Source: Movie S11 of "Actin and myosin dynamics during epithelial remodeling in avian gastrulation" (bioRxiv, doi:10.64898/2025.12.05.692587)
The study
The authors made transgenic quail lines reporting actin and myosin and filmed live embryos cultured outside the egg, to follow how epithelial cells of the epiblast divide, rearrange and leave the sheet around gastrulation.

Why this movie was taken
It gives an apicobasal view of a single cell away from the primitive streak, as a companion to a similar movie of a cell at the streak. The embryo expresses Myosin-tdTomato (magenta, myosin light chain) and was electroporated with cytoplasmic eGFP (green, fills electroporated cells). The stage is probably HH 3, as in the companion movies; the full legend was not available. Top panel: merged view of the epithelial surface. Below, apparently optical side sections: merged, myosin only, GFP only. Which side is apical is not labelled. White arrowheads mark the followed cell at the start. The clock is hour:min:sec and runs from 00:00:00 to 00:35:00, about 1 min per frame (inferred). Scale bar 5 µm.

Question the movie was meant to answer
How do the cell's shape, its contents and its myosin change over time along the apicobasal axis?

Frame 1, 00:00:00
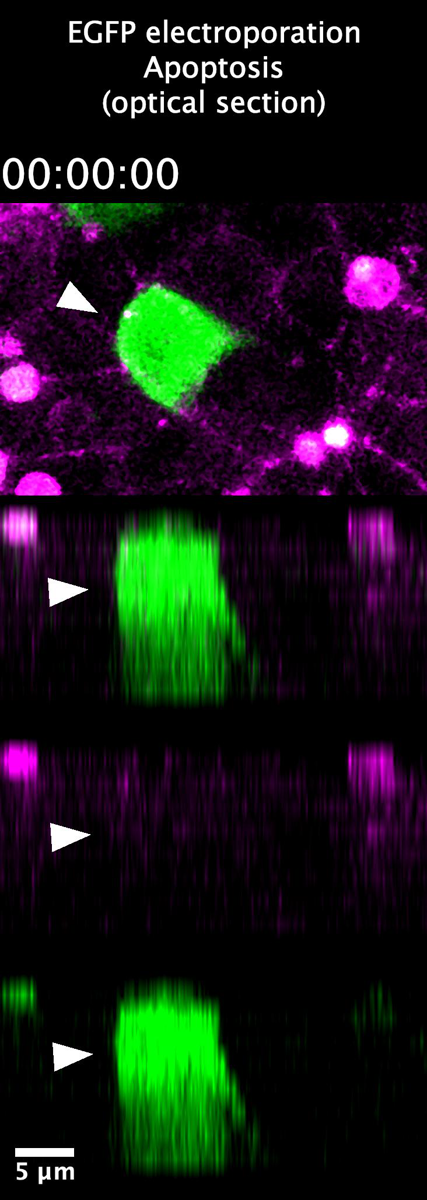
The epiblast of the early quail embryo is an epithelium in which each cell spans from an apical surface, sealed to its neighbours by junctions, to a basal side. Myosin II pulling on actin at the apical junctions sets the tension that keeps cells in the sheet or helps shrink the apical face of those that leave. The movie's title says this cell will undergo apoptosis. In other epithelia, caspases activate ROCK, the dying cell contracts and blebs, and it and its neighbours build actomyosin that expels it. The experiment asks where along the apicobasal axis myosin builds up, and where the cytoplasm goes.

For now the cell is still intact and integrated: cytoplasmic eGFP fills a smooth-edged, angular profile about 10 µm wide and a column at least 15 µm tall, so its membrane is holding its contents. The eGFP dims with depth, which may be only optical loss. Myosin shows no clear cortical band or cable around this cell, only small puncta at its edge, while neighbours carry faint junctional lines. The round, myosin-rich bodies nearby, 3–5 µm across, lie at the upper face in side section, so that face is probably apical; they may be blebs or fragments of earlier dying cells.

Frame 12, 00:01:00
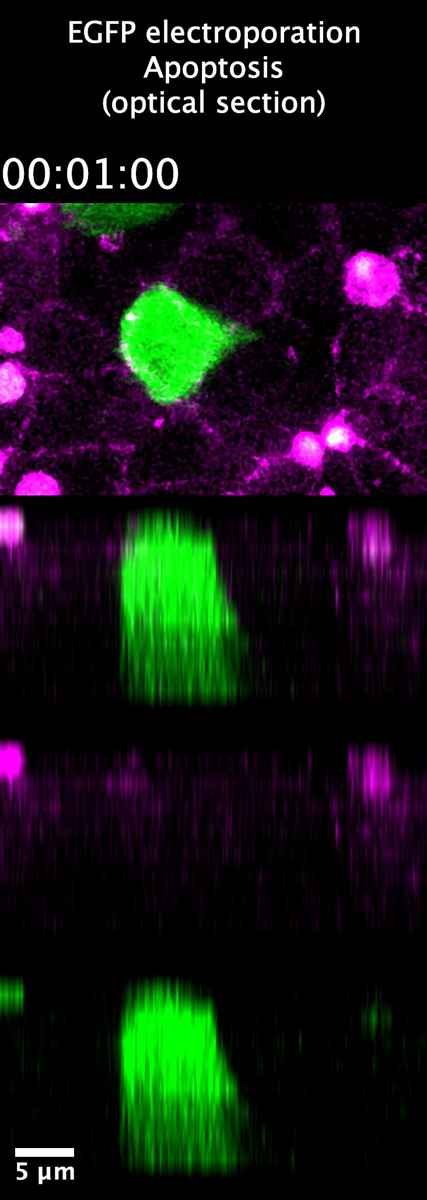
The cell is still alive-looking and whole after one minute, but it may be starting to pull in its upper part. In side section the upper part of the eGFP column is slightly narrower, about 8 µm, and its flank now slopes outward toward the base. At the surface, the body is a little more compact, while one corner stays drawn into a thin point, as if still anchored to a neighbour or junction. These shifts are under 1 µm, so ordinary junctional jostling could also explain them.

The cytoplasm has not leaked or fragmented. Myosin forms small puncta along the cell's edge but no continuous ring or apicobasal band, so any contraction has yet to recruit a visible cable. One nearby myosin-rich body has moved about 1 µm away from the cell, which suggests it is only loosely held at the surface, consistent with debris.

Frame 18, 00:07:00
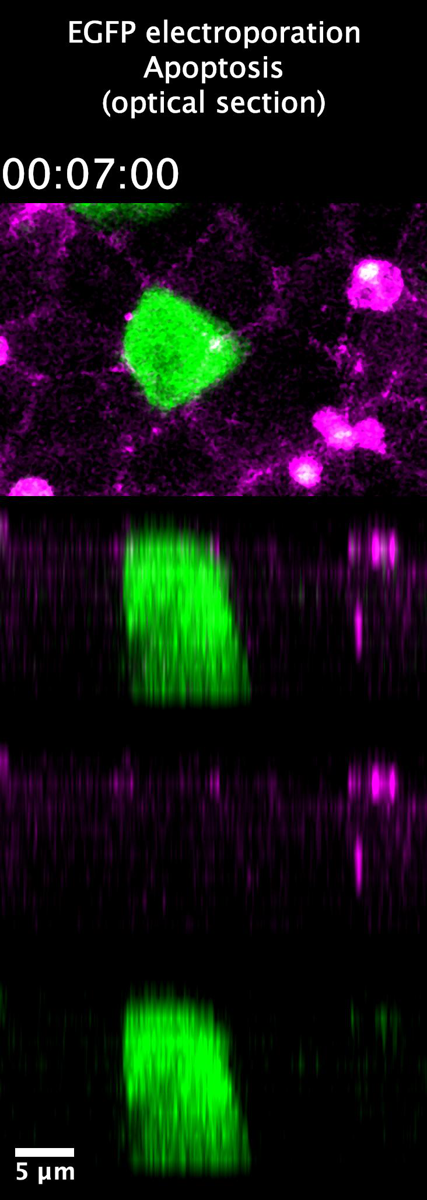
The cell is still intact and in the sheet seven minutes in, and it has not entered a visible execution phase. Its eGFP fills one smooth-edged column with no blebs or leak, so its membrane still holds. The upper part stays about 8 µm wide above a broader, slanted base, so the narrowing I suggested earlier has not progressed and was probably ordinary jostling. The column's top lies about 1 µm lower, but the neighbouring myosin layer has shifted with it, so this is not evidence of shortening.

Myosin comes in brief pulses at one vertex. The drawn-out corner has become blunter and fuller, and where a neighbour's junction meets it a myosin focus flared at 3:00, faded to about half by 4:00, then built up again from 6:00 to its brightest at 7:00. Such flares suggest local, reversible contraction at a shared vertex, as in any remodelling epithelium, rather than a commitment to leave. Faint spots also mark both flanks near the upper face, as expected of apical junctions, but there is still no ring or lateral band.

The rounded bodies slide several micrometres within minutes while junctions barely move, strengthening the case for loose debris on the surface.

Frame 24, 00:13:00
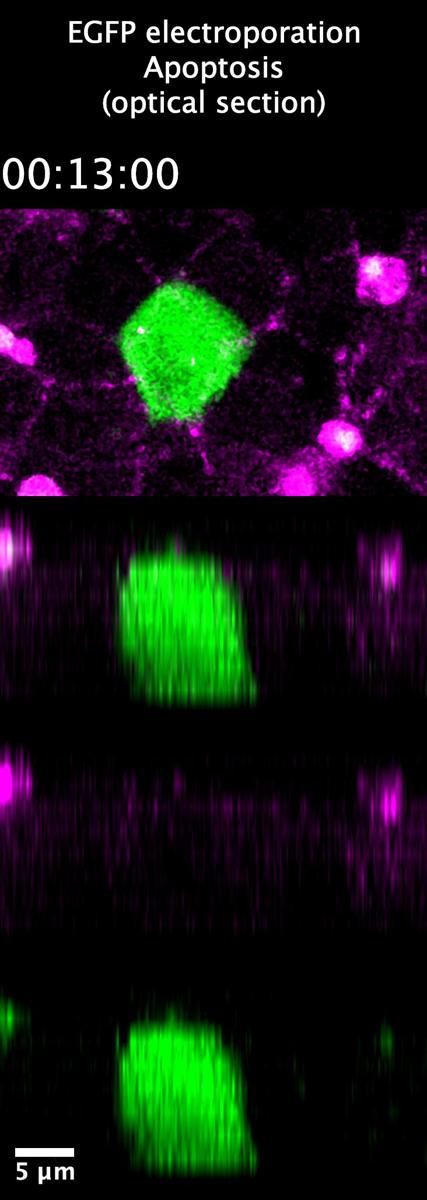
The cell is still intact at 13 minutes and, if anything, has relaxed rather than contracted. Its eGFP outline at the surface has grown from a kite into a fuller pentagon about 11–12 µm across, a gain of roughly a quarter in area since 7:00 (about 80 to 104 µm²), and the apical outline traced by junctional myosin has widened too, from roughly 50 to 60 µm². In side section the column is only about 1 µm broader at a matched depth. The eGFP edge remains sharp, with no blebs or fragments. The column's top sits 1–2 µm lower, but the surrounding myosin layer has dropped as much and the base is cut off by the imaged volume, so true shortening is unproven.

Myosin remains patchy and pulsed. The vertex focus lost about half its brightness within a minute and then lingered as a weaker spot; puncta also appeared along the adjoining edge and at other corners. Junctional myosin in neighbours radiates from several corners, so the cell probably still carries tension through shared vertices. No ring or lateral band has formed. The fuller outline could reflect neighbours pulling outward, early cell rounding, or the deeper body bulging.

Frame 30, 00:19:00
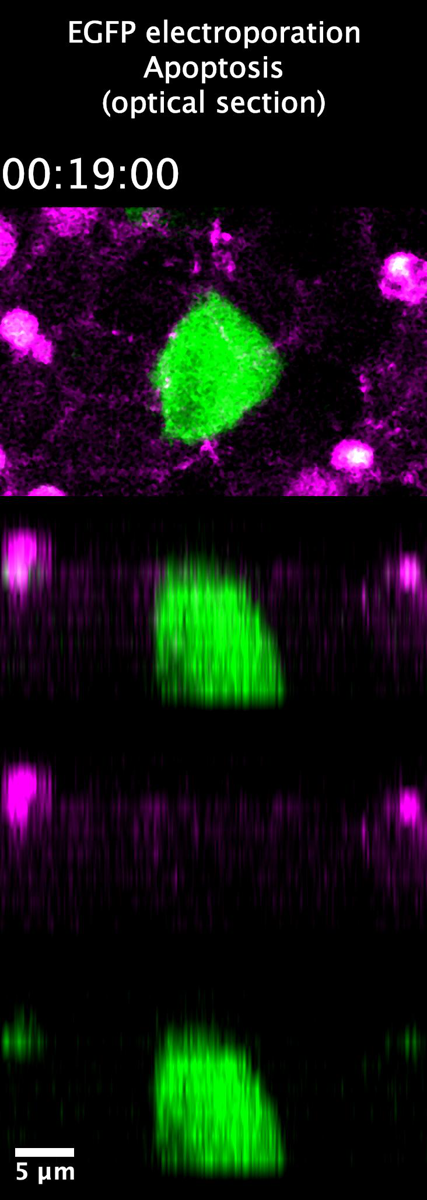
The cell is still whole, and its apical outline has changed shape without clearly shrinking. In side section, the upper end of the eGFP column has narrowed from about 8 to 6–7 µm while the lower part stays about 10–11 µm wide, and one flank slopes more strongly. That could look like the start of apical constriction, but the surface view argues against it.

In the last two or three minutes, thin myosin lines have become clearer inside the edge of the cell's eGFP outline, meeting near the corner where a neighbour's junction joins. They probably mark the cell's apical junctions, with its deeper body bulging outward beneath the neighbour. The polygon they trace has become narrower across and longer from end to end, from roughly 11–12 to 13 µm long, while its area stays near 60 µm², as it was at 13:00. The eGFP outline is also no smaller. The cell is therefore being stretched or sheared by its neighbours, with angular corners that suggest tension at the vertices, and the section cuts its narrowing axis.

Myosin has not formed a closed ring or lateral band, and the eGFP shows no blebbing, leakage or fragmentation.

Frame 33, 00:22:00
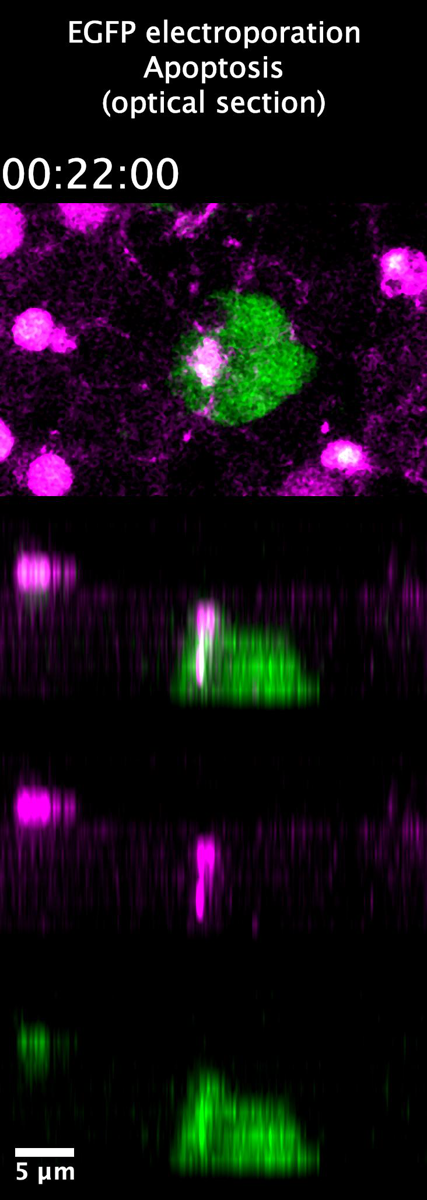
The cell has abruptly contracted its apical end, within about two minutes, and its body is pulling down from the surface. It stayed tall and full until 20:00, with its apical face still open. By 21:00 a patchy myosin mesh, about 3 by 9 µm, brighter along its rim but with puncta across it, filled a much smaller apical area, and by 22:00 this had collapsed into a dense focus about 3 µm across. A wide apical face has thus closed to a small fraction of its size. Myosin across the face as well as at its border suggests that the dying cell contracts its own apical cortex, though neighbours could contribute too.

Myosin also runs about 5–7 µm down the apicobasal axis, taller than debris beside it but blurred by coarse optical slices about 2 µm apart. It may mark a contracted apical neck; dying cells of the fly leg epithelium build an apicobasal myosin cable at the end of apical constriction (PMC6658619). Beside it, the top of the eGFP body has dropped more than 5 µm, of which about 2 µm is the whole sheet sinking, while its lower part spreads to about 12 µm. Cytoplasm is probably being squeezed basally. The eGFP dimming could reflect this greater depth or some leakage. No clear fragments have appeared, so contraction precedes visible break-up.

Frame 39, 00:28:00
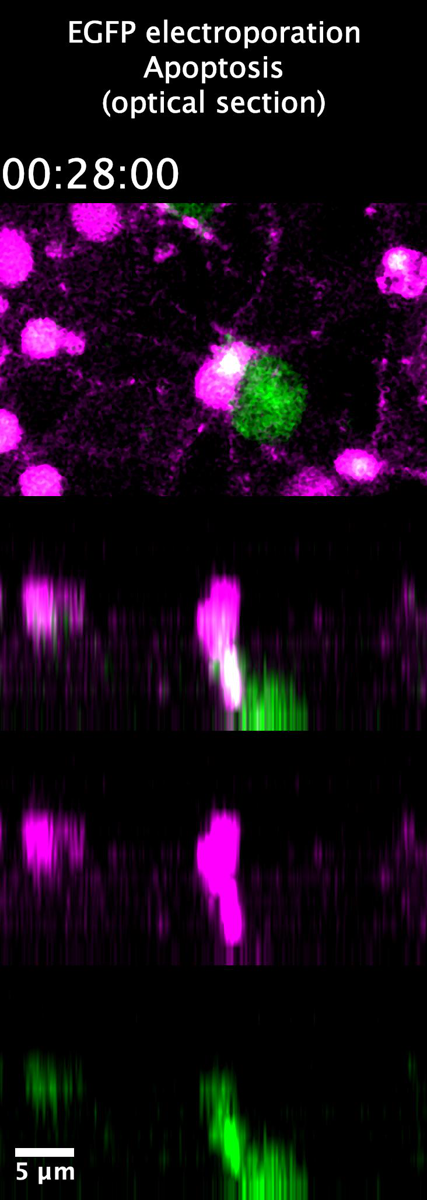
The cell is now breaking up, with most of its cytoplasm displaced basally, so contraction did come before fragmentation. From 23:00 to 25:00 its eGFP body split into two or three rounded lobes around the myosin focus. A second, smaller myosin focus appeared beside the first at 23:00 and by 24:00 sat deeper, between the lobes, so actomyosin is probably pinching cytoplasm apart as well as closing the apical end. The smaller lobes then faded or sank from view, and only one focus could be made out by 27:00. The remaining eGFP is a rounded body about 6–7 µm wide, at the bottom of the imaged volume and beside the lower tip of the myosin. The whole sheet has sunk about 2 µm meanwhile, and from 25:00 the volume reaches about 2 µm deeper, so the eGFP that brightens then is not new. Neighbours' faint junctional lines point toward the focus, consistent with their closing the gap.

The large myosin-rich body above the focus appeared abruptly at 27:00, at the debris level. A similar loose body lay several micrometres away at 26:00 and then vanished from there, so it probably drifted in. eGFP overlapping the focus is about as bright as its myosin, some three times the ratio in debris, so bleed-through explains only part and the focus holds or overlies the cell's cytoplasm.

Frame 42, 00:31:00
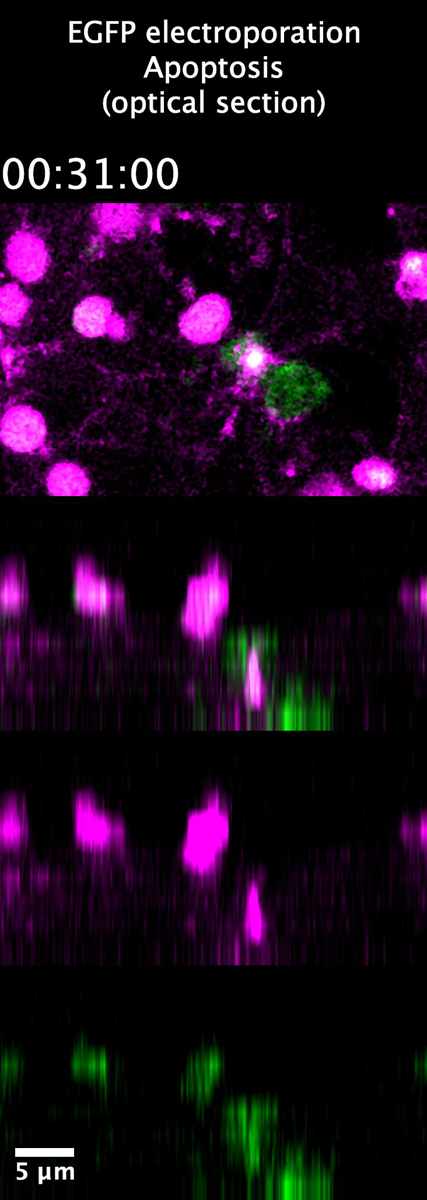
The dying cell is still being pinched apart, and its cytoplasm now lies on both sides of the constriction. A small eGFP lobe, seen beside the myosin focus from 29:00, forms by 31:00 a cap about 4 µm wide at and above the focus's upper tip, roughly level with the neighbours' junctional myosin. Little myosin overlaps its upper part, so bleed-through cannot explain it. If the upper face is apical, the cell is probably being cut into apical and basal pieces, though a remaining thread cannot be excluded.

The myosin focus has narrowed to a spindle just under 2 µm wide, from nearly 3 µm at 29:00–30:00, and about 5 µm tall, consistent with a tightening neck or contractile remnant. The deeper body stretched and became irregular by 30:00, with myosin spots on it, then compacted and dimmed, suggesting its cortex is still contracting. A second small lobe dimmed.

The large myosin-rich body slid off by 29:00 while the focus stayed, confirming it was loose and not part of the neck.

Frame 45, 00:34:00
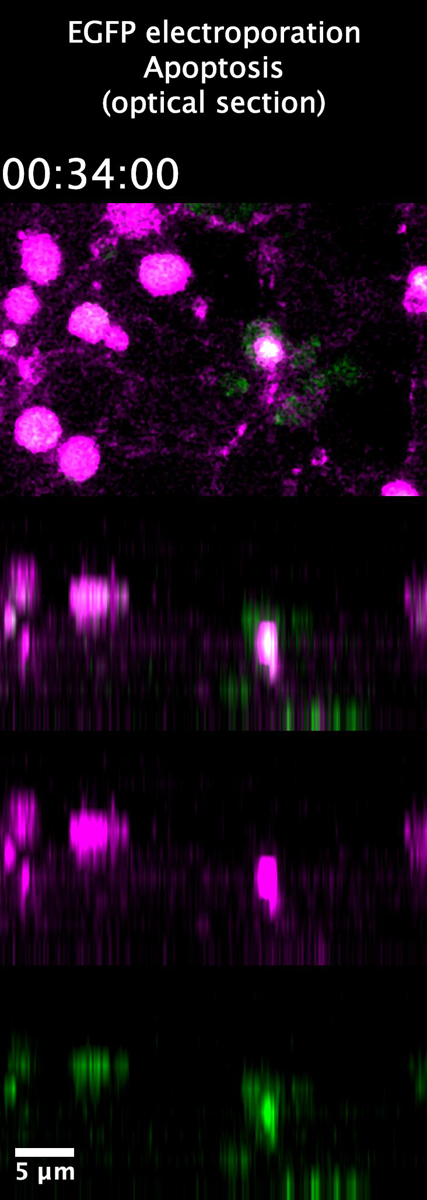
The dying cell is now largely broken up: its deep part has gone from view while a compact remnant stays at the closure point. The deep eGFP body was rounded at 32:00 and stretched to about 8–9 µm at 33:00, with a very bright separate lobe present only in that frame; by 34:00 only faint patches remained at the bottom of the imaged volume. The neighbours' layer did not sink in this minute, so the sheet has not simply carried the body out of view. Break-up by its own cortex with pieces moving deeper, leakage, or a neighbour dragging it away would all fit, and none is shown. The bright lobe may be a fragment or a passing eGFP-labelled cell.

The myosin focus thinned to about 1.4 µm at 32:00, then thickened again to about 2 µm by 34:00, and it has risen about 2 µm, one optical slice, toward the presumed apical face, so it is not a steadily tightening neck. Its eGFP relative to myosin is two to three times that of debris, so bleed-through alone is unlikely. It is probably a condensed contractile fragment holding trapped cytoplasm, with a small eGFP cap and lobes around it. Neighbours' myosin lines converge on it from opposite sides, consistent with closure, but its expulsion has not been seen.

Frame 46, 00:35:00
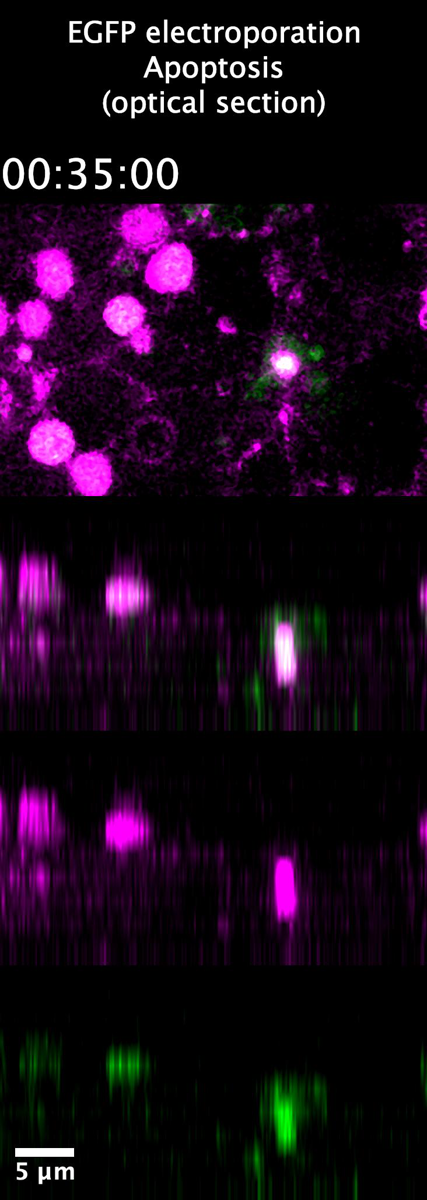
By the last frame the dying cell has been reduced to a compact contractile remnant that is still lodged in the epithelium. The deep eGFP patches seen a minute ago have nearly gone, leaving one faint streak, though the sheet lies no deeper, so the basal pieces have probably moved deeper, dispersed or been taken up. The myosin focus remains a rod about 2 µm wide and 5 µm tall, now with eGFP along most of its length, consistent with cytoplasm trapped inside it. Small eGFP lobes still flank and cap it near the presumed apical face, and myosin-lined junctions still reach it. Closure looks advanced, but neither expulsion nor engulfment has been seen.

The focus and several rounded bodies shifted together by about 1.5 µm, indicating tissue or stage drift. Two other bodies moved differently, so not all this debris is equally loose. The faint myosin ring about 4 µm across on a nearby cell is not a new kind of event: similar rings appeared on the same side of the dying cell at 16:00 and 29:00 and faded within minutes, so it is probably a transient cortical structure or bleb on a living neighbour.

Overall, apical myosin contraction preceded fragmentation, and cytoplasm was seen on both the apical and basal sides of the constriction before the basal part disappeared.

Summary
Epiblast cells are held in a sheet by apical junctions under actomyosin tension; a dying cell must leave without opening a gap. For about 20 minutes this eGFP-filled cell, labelled apoptotic by the movie, stayed whole, at least 15 µm tall, with only pulsed myosin puncta at its edges and vertices. Its apical outline widened by 13:00 and then elongated, at near-constant area of about 60 µm², so it had not begun to close. Between 20:00 and 22:00 a patchy myosin mesh, about 3 by 9 µm at 21:00, collapsed into a focus about 3 µm across and 5–7 µm tall, while the eGFP body dropped 3–4 µm relative to the neighbours' myosin layer and spread basally.

From 23:00 to 25:00 the cytoplasm split into lobes around the focus, with a second focus from 23:00; only one was visible by 27:00. By 31:00 eGFP lay both above and below the constriction. The deep body disappeared between 33:00 and 35:00, leaving a myosin rod 5 µm tall containing eGFP. Neighbours' junctions converged on it, probably closing the gap, but its final removal was not seen.

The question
The movie answers partly. The cell's shape goes from a full column (00:00, 07:00) to an apically pinched, basally spread body (22:00), then to separate lobes (31:00) and a small remnant (35:00). Myosin goes from scattered puncta to one dense focus elongated along the apicobasal axis, and contraction precedes visible break-up. Cytoplasm first shifts basally, then occupies both sides of the constriction, and finally fades except around the remnant.

Three things stay open. Apical identity is inferred from the debris level, though the study's companion movie at the streak is projected from the dorsal side, the apical face of the epiblast. Depth is sampled only about every 2 µm, and the sheet sinks about 8 µm in a volume that cuts off the base, so heights and the fate of basal pieces are uncertain. Myosin of the dying cell cannot be fully separated from that of its neighbours.

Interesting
First, contraction is abrupt: after some 20 quiet minutes, the apical end collapses within about two. The study's other two dying cells (Movies S5, S9) collapse in about two to four minutes, whereas the ingressing cell at the streak (Movie S10) narrows over most of an hour and stays in one piece. This suggests a switch, perhaps caspase-cleaved ROCK1, which drives apoptotic contraction in other cells (PMC11139034). I am confident of the timing, not the cause. Imaging a caspase sensor with myosin, with caspase or ROCK inhibitors, would test it.

Second, the remnant's eGFP relative to myosin is usually two to three times that of debris, and the rod persists without steadily tightening (31:00–35:00). In the companion extrusion movie myosin floods the dying cell's own apical face before condensing into a similarly lasting focus, which favours a condensed fragment of the dying cell over a purely neighbour-built cable; moderately sure. Mosaic myosin labelling would show whose myosin it is, and a membrane marker whether it is sealed.

Third, cytoplasm appears on both sides of the constriction, so one dying cell may shed pieces apically and basally. I am moderately sure of the split, unsure of the pieces' fate. Deeper, longer imaging with a membrane label and a pH-sensitive reporter could distinguish shedding, leakage and uptake by neighbours.

